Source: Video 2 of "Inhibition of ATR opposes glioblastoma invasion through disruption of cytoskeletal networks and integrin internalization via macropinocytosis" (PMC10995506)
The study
The authors work with primary human glioblastoma cell lines, derived from resected tumours and plated sparsely on Matrigel-coated plates. They block ATR, a kinase best known for its role in the DNA damage response, with drugs such as VE822, and examine cell movement, uptake of material and the cytoskeleton.

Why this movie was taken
Supplementary Videos 1 and 2 are cited together with a figure of migrating G7 glioblastoma cells filmed by time-lapse after 24 h of exposure to either the ATR inhibitor or the solvent DMSO. The file has no descriptive caption and the frames shown have no labels; from the file order this is probably the inhibitor-treated one, but that is not certain. Single panel, greyscale transmitted light (looks like phase contrast), no fluorescent marker. The cells have thin neurite-like projections, which the paper also calls tumor microtubes. 95 frames; frame interval and scale are not given.

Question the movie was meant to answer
How do the cells and their projections, including the tips, behave over time under this condition?

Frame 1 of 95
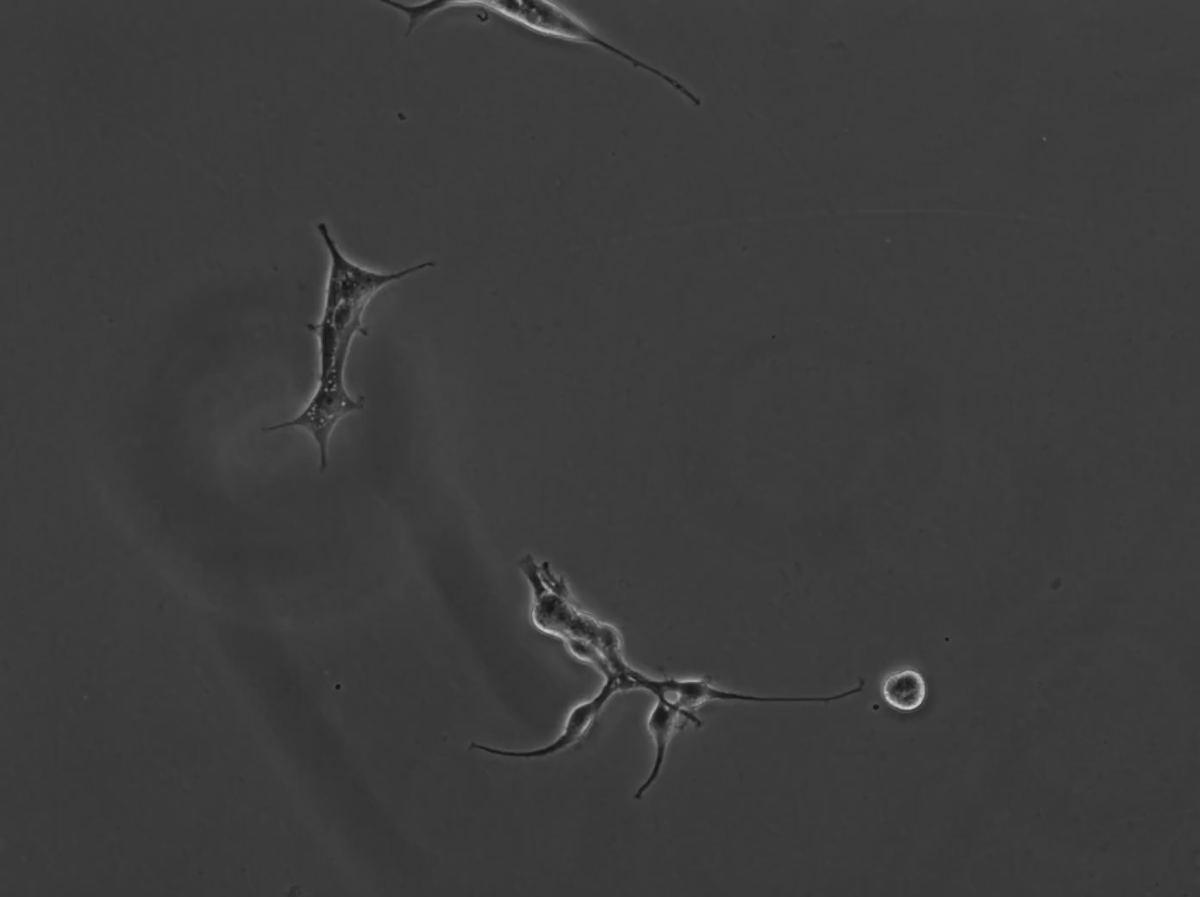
These glioblastoma cells crawl over a laminin-rich matrix by extending thin projections, gripping with integrin adhesions, and pulling the cell body along with actomyosin while older adhesions are released and recycled. In cells like these, bundled microtubules generally stiffen the projection shafts, while actin drives exploration at the tips. The experiment asks whether ATR, beyond its role in DNA damage signalling, supports this cycle. If this is the inhibitor-treated movie, the cells have already had 24 h of drug, so it cannot show the onset of any effect.

At the start, most cells are attached and polarized. Several cell bodies huddle in a branched cluster and send slender, tapering processes outward; the longest spans several cell-body widths and ends in a small hooked tip close to a separate round cell. That cell has withdrawn from the matrix, and could be in mitosis, loosely attached or dying. A second group, probably two cells end to end, is spread flatter, with concave edges between pointed corners that suggest tension held at a few anchor points. Its lower part contains phase-bright granules, which could be vesicles or lipid droplets; their origin cannot be told here. Whether the tips advance, hold or retract needs later frames.

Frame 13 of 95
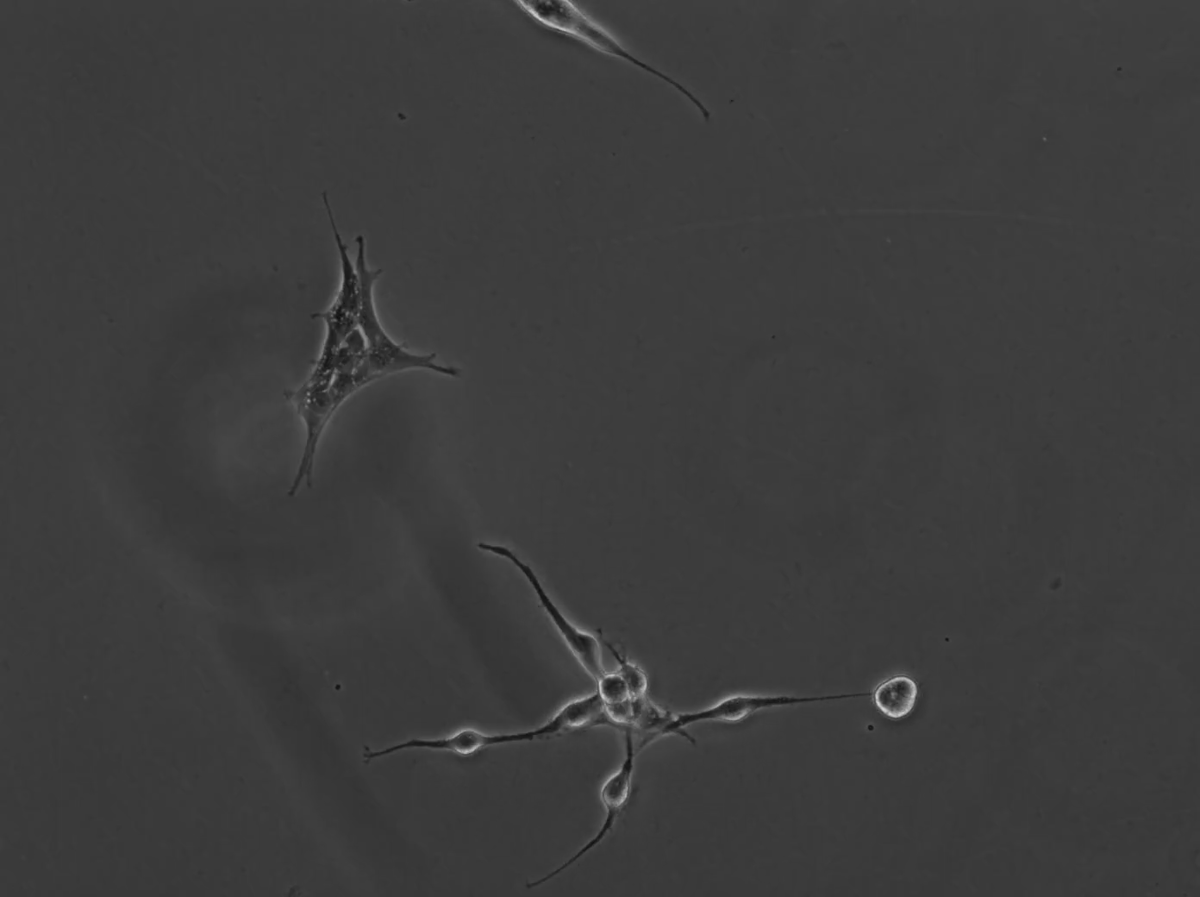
The cells in the cluster sort into a tight hub and outward-moving arms. Two of them advance their tips away from the hub while their spindle-shaped bodies follow along the same track, a saltatory-type movement in which actin probably drives the tip and actomyosin the body. The process opposite lengthens differently: its tip first stays anchored while the rounded bodies withdraw into the hub, then a body slides out along it and the tip advances modestly.

The flatter pair contracts early, losing its side protrusions and keeping thin tethers, then respreads with a new sideways protrusion. Such a cycle requires adhesions to be released and rebuilt.

The longest projection now reaches the round cell, though contact does not prove a connection. That cell became two-lobed, then compact again, fitting a large bleb, failed division or overlapping daughters. If ATR is inhibited here, the drug has not abolished extension, retraction or body movement; only a control could reveal subtler impairment.

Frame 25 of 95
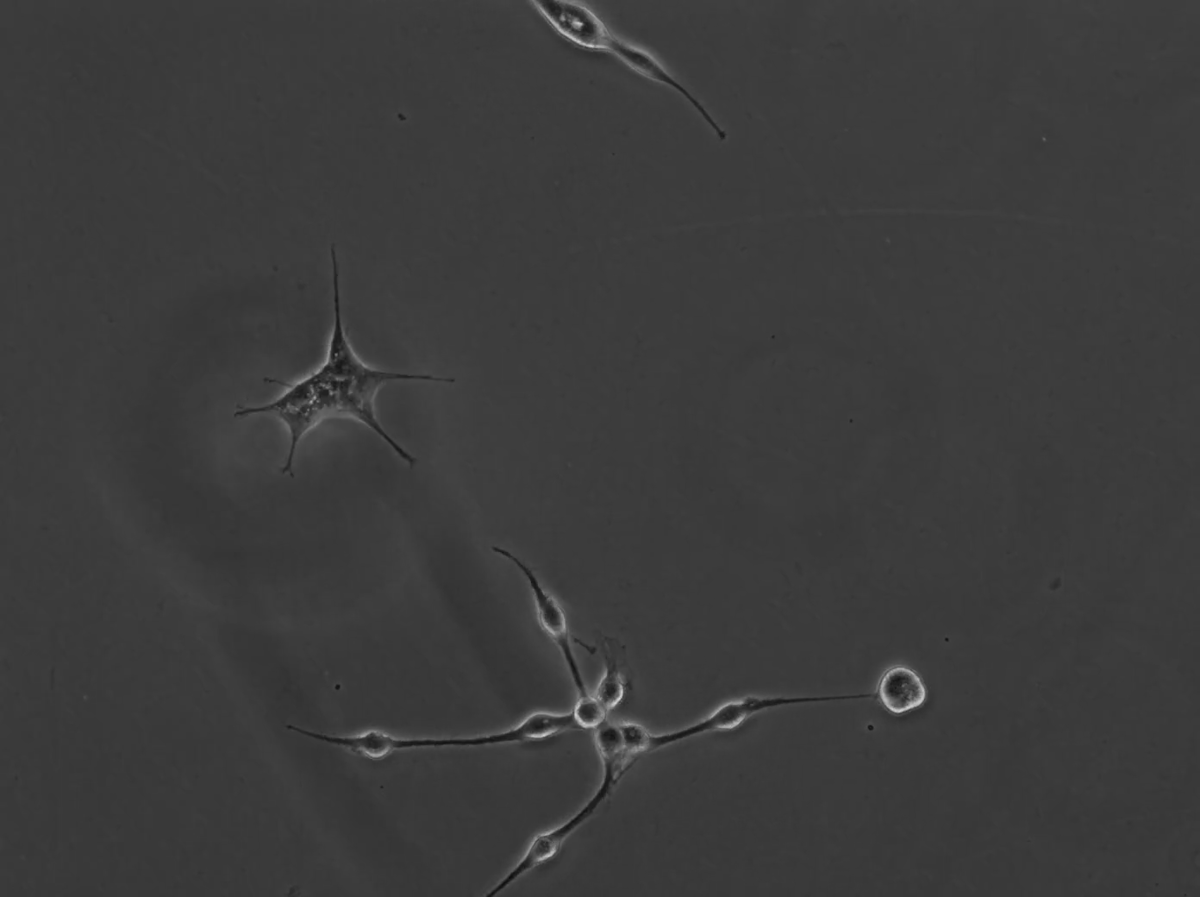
The cells in the cluster keep pulling apart along separate tracks, but not all arms produce net travel. Two bodies glide outward behind advancing tips, leaving long trailing processes to the hub, where the rounded cells are loosening, probably under that traction. In the third arm the body slides out, back and out again while its tip extends briefly, then settles slightly back, so body transport and tip advance can uncouple.

The flatter pair turns from elongated to star-shaped: it withdraws its lower foot, shortens its upper end and grows new thin protrusions beside and below, keeping one older side arm. Such exchange of anchors reorients the cells rather than carrying them far.

The isolated cell at the edge of the field advances its tip modestly, and a bulge separated from the main body by a narrow waist appears in its leading process. This could be a cytoplasmic dilation like that of migrating neurons, but a second, smaller cell body using the same process is at least as likely.

The round cell becomes lobed and compact repeatedly, favouring blebbing over the failed division suggested earlier; the projection touching it barely moves.

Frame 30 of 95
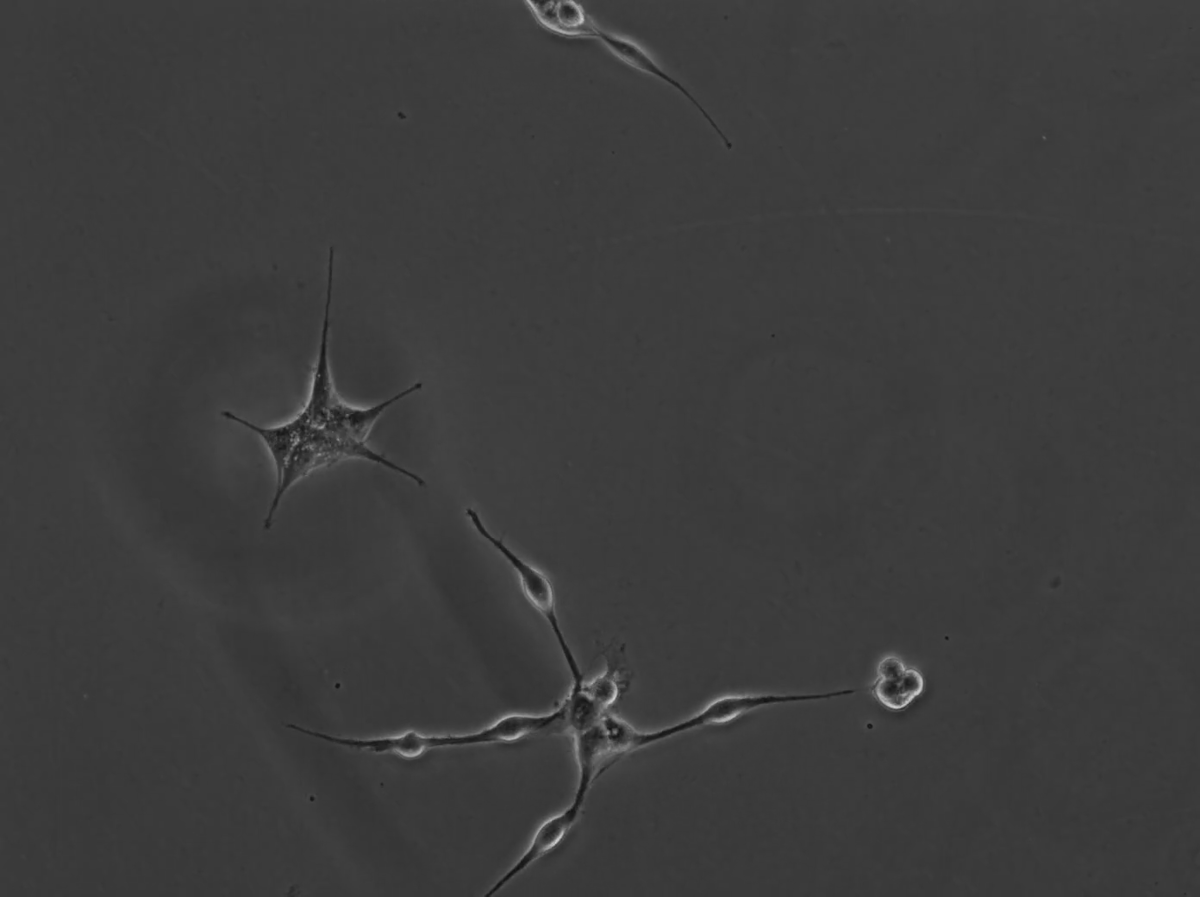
The cells' tips and bodies now behave almost independently. In the arm nearest the star-shaped cell, the tip advances steadily while the body slips back slightly, then follows in a surge. Its side branch collapses into a nub that merges with the trailing process, so losing a competing anchor may have helped commit the cell to one axis. In the opposite-side arm the tip stays fixed while the outer body slides back and the inner one moves out, bringing them closer; transport along a projection is thus reversible. In the hub, rounded cells flatten, probably re-adhering.

The star-shaped cell shifts its mass away from its long arm, whose tip holds, while the arms ahead extend. One side arm retracts quickly and is replaced at a new angle.

The round cell becomes three-lobed while the projection still touches it; only then does the projection's tip draw back, with a faint thread still spanning the new gap. The contact was therefore probably adhesive, but not strong enough to hold the tip. Large blebs, fragmentation or abnormal division all fit the three lobes, so blebbing is no longer clearly favoured.

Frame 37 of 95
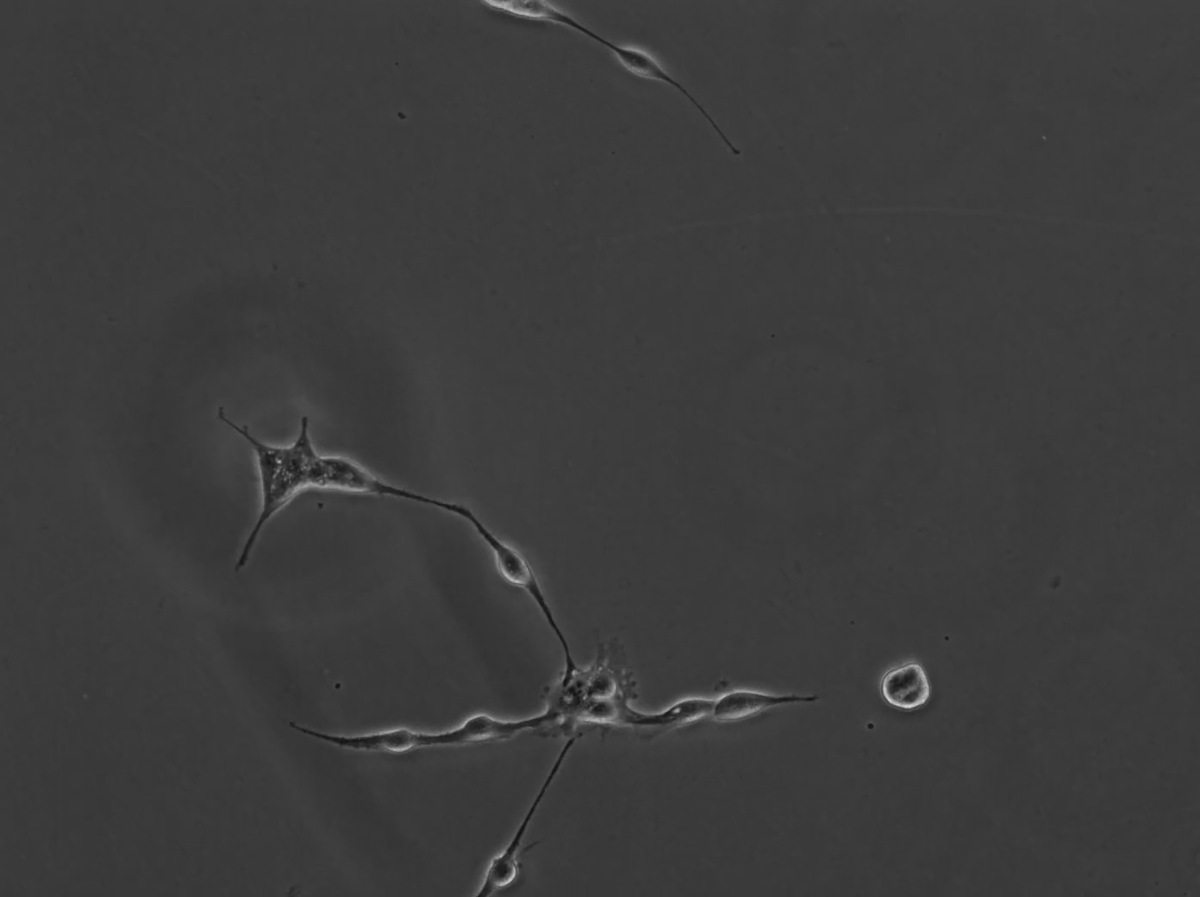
The star-shaped cell pair commits to a new axis and joins the cluster. Its long arm holds at first, then collapses within about one frame interval, as expected when a loaded adhesion gives way; a second arm follows soon after. The arm facing the cluster survives and grows until it meets the neighbouring tip, which has stayed put while its body slid toward the hub and back out. A rounded body then pushes into the surviving arm, supporting two cells. Contact may be adhesive or simple overlap; cytoplasmic continuity cannot be judged.

In the hub, a body carrying a bright granule slips into the arm facing the round cell. That arm's tip retracts, the last thread to the round cell disappears, and the tip partly re-extends. The lower cell pulls away, thinning its trailing process, while the hub's fringe spreads.

The round cell recompacts, arguing against irreversible fragmentation. A bright line now separates two dark masses inside it, more like a border between packed bodies than aligned chromosomes, though neither is proven. A separate spindle-shaped body becomes clear in the edge cell's process, moving outward while the bodies behind it retreat.

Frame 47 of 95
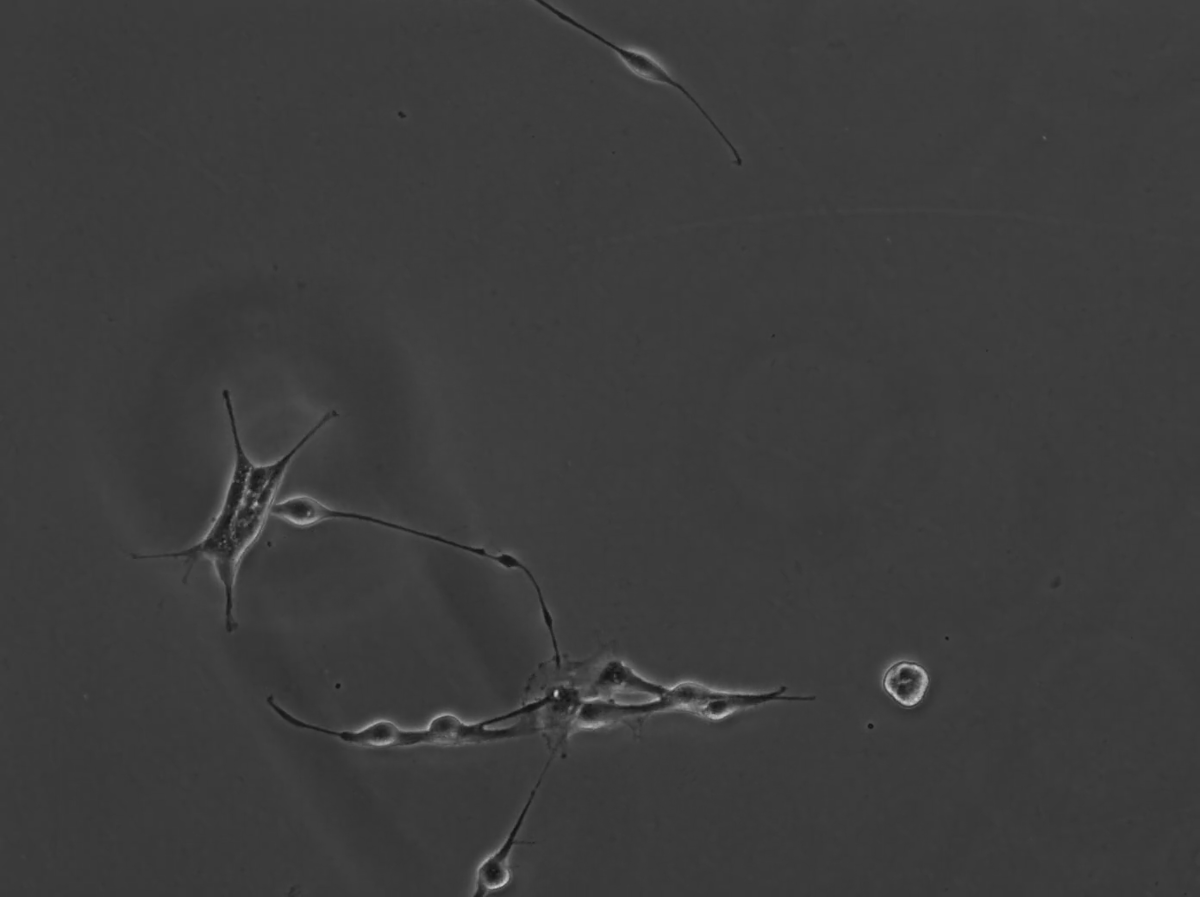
The migrating cell between the hub and the star-shaped pair becomes the main traveller, moving several body lengths until its body abuts the pair. Its leading process shortens as the body approaches, while its trailing process stays attached at the hub and lengthens. A nub marks the bend, probably a local adhesion that holds the process under tension.

The pair's commitment to the cluster axis, inferred earlier, was temporary: it withdraws its connecting arm and its second body returns. The two then lie side by side, lengthening their upper arms and growing new lower and side arms.

In the hub, a rounded cell extends a new process beside the arm facing the round cell and follows it outward, while neighbours flatten. On the opposite arm, the inner body closes on the outer one as the tip advances and curls.

The round cell stays compact for most of the interval and turns only shallowly three-cornered, with a bright line still visible inside and no spreading; a persistent border between packed bodies would fit. Overall, motility remains strong but reversible.

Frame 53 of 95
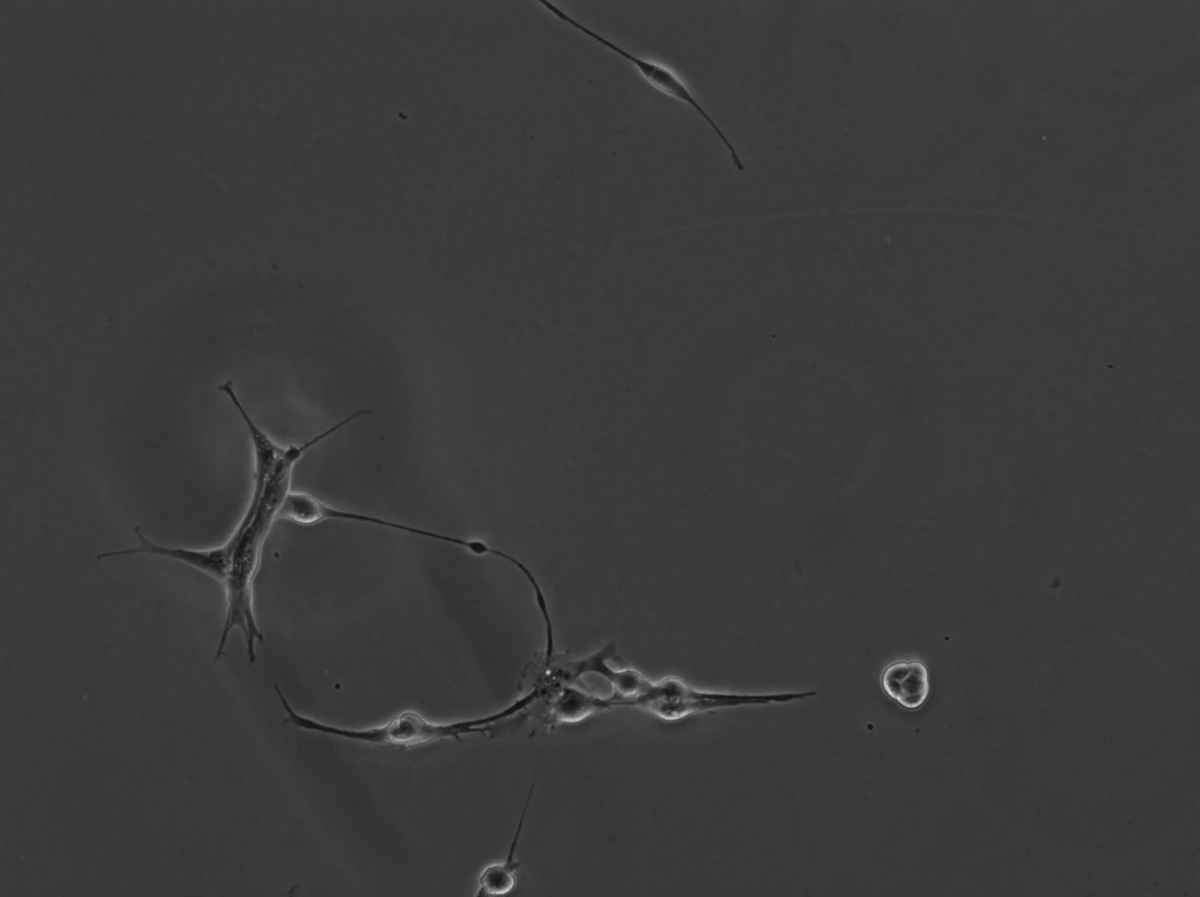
The lower migrating cell now breaks free of the cluster: its thinned trailing process still reaches the hub until late in the interval, then lets go and recoils within about one frame interval. The body barely advances, so release of the rear alone does not produce net travel.

On the opposite-side arm, the outer body slides back first and the inner one then moves out until they overlap, while the tip holds; fusion cannot be inferred.

The main traveller stays beside the pair. The nub on its trailing process leaves the bend and slides steadily toward its body, while the bend itself stays where it was. The two are therefore separate: the nub is probably a packet of cytoplasm or membrane being transported, and the bend a place where the process is held to the matrix.

The pair narrows, lengthens and branches its side arm, and splits its lower foot into two prongs, probably exploratory actin growth that adds anchors. The edge cell's body advances behind a nearly stationary tip, while the bodies facing the round cell retreat hubward. The round cell is shallowly three-lobed again, with lines between the lobes, still unspread.

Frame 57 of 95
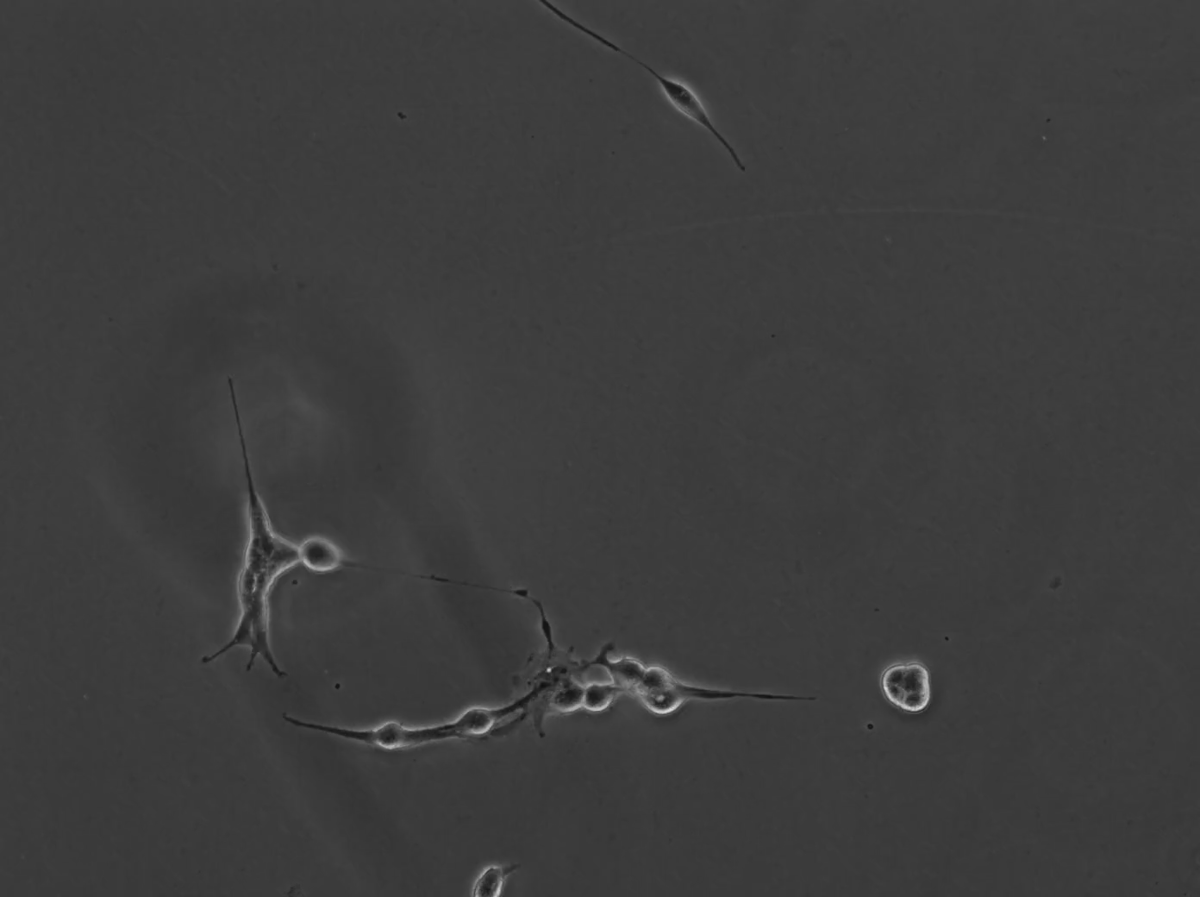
A hub cell very probably divides. It is spread at the start, rounds into a phase-bright sphere within one frame interval, holds that shape for about two frames, elongates, and is then replaced by two rounded bodies of similar size separated by a bright border. This order fits mitotic rounding, anaphase and cytokinesis better than a neighbour moving in, although chromosomes are not visible.

The main traveller drains its trailing process. The nub slides bodyward and merges into a thicker proximal stretch, supporting the packet reading. Behind it the shaft thins to a beaded thread still reaching the hub, and the body rounds up. Beading fits axial tension or loss of internal microtubule support, but neither is visible.

The adjoining pair reorients again: its upper side arm withdraws gradually, while its lower side arm collapses within about one frame interval. Its upper tip holds as the cell mass moves away, so that arm lengthens mainly by stretching; the lower foot fans into three prongs.

On the opposite arm the tip loses its curl and slips back at once, and the overlapping bodies then separate, arguing against fusion. The released lower cell has reabsorbed nearly all its rear process without clear travel.

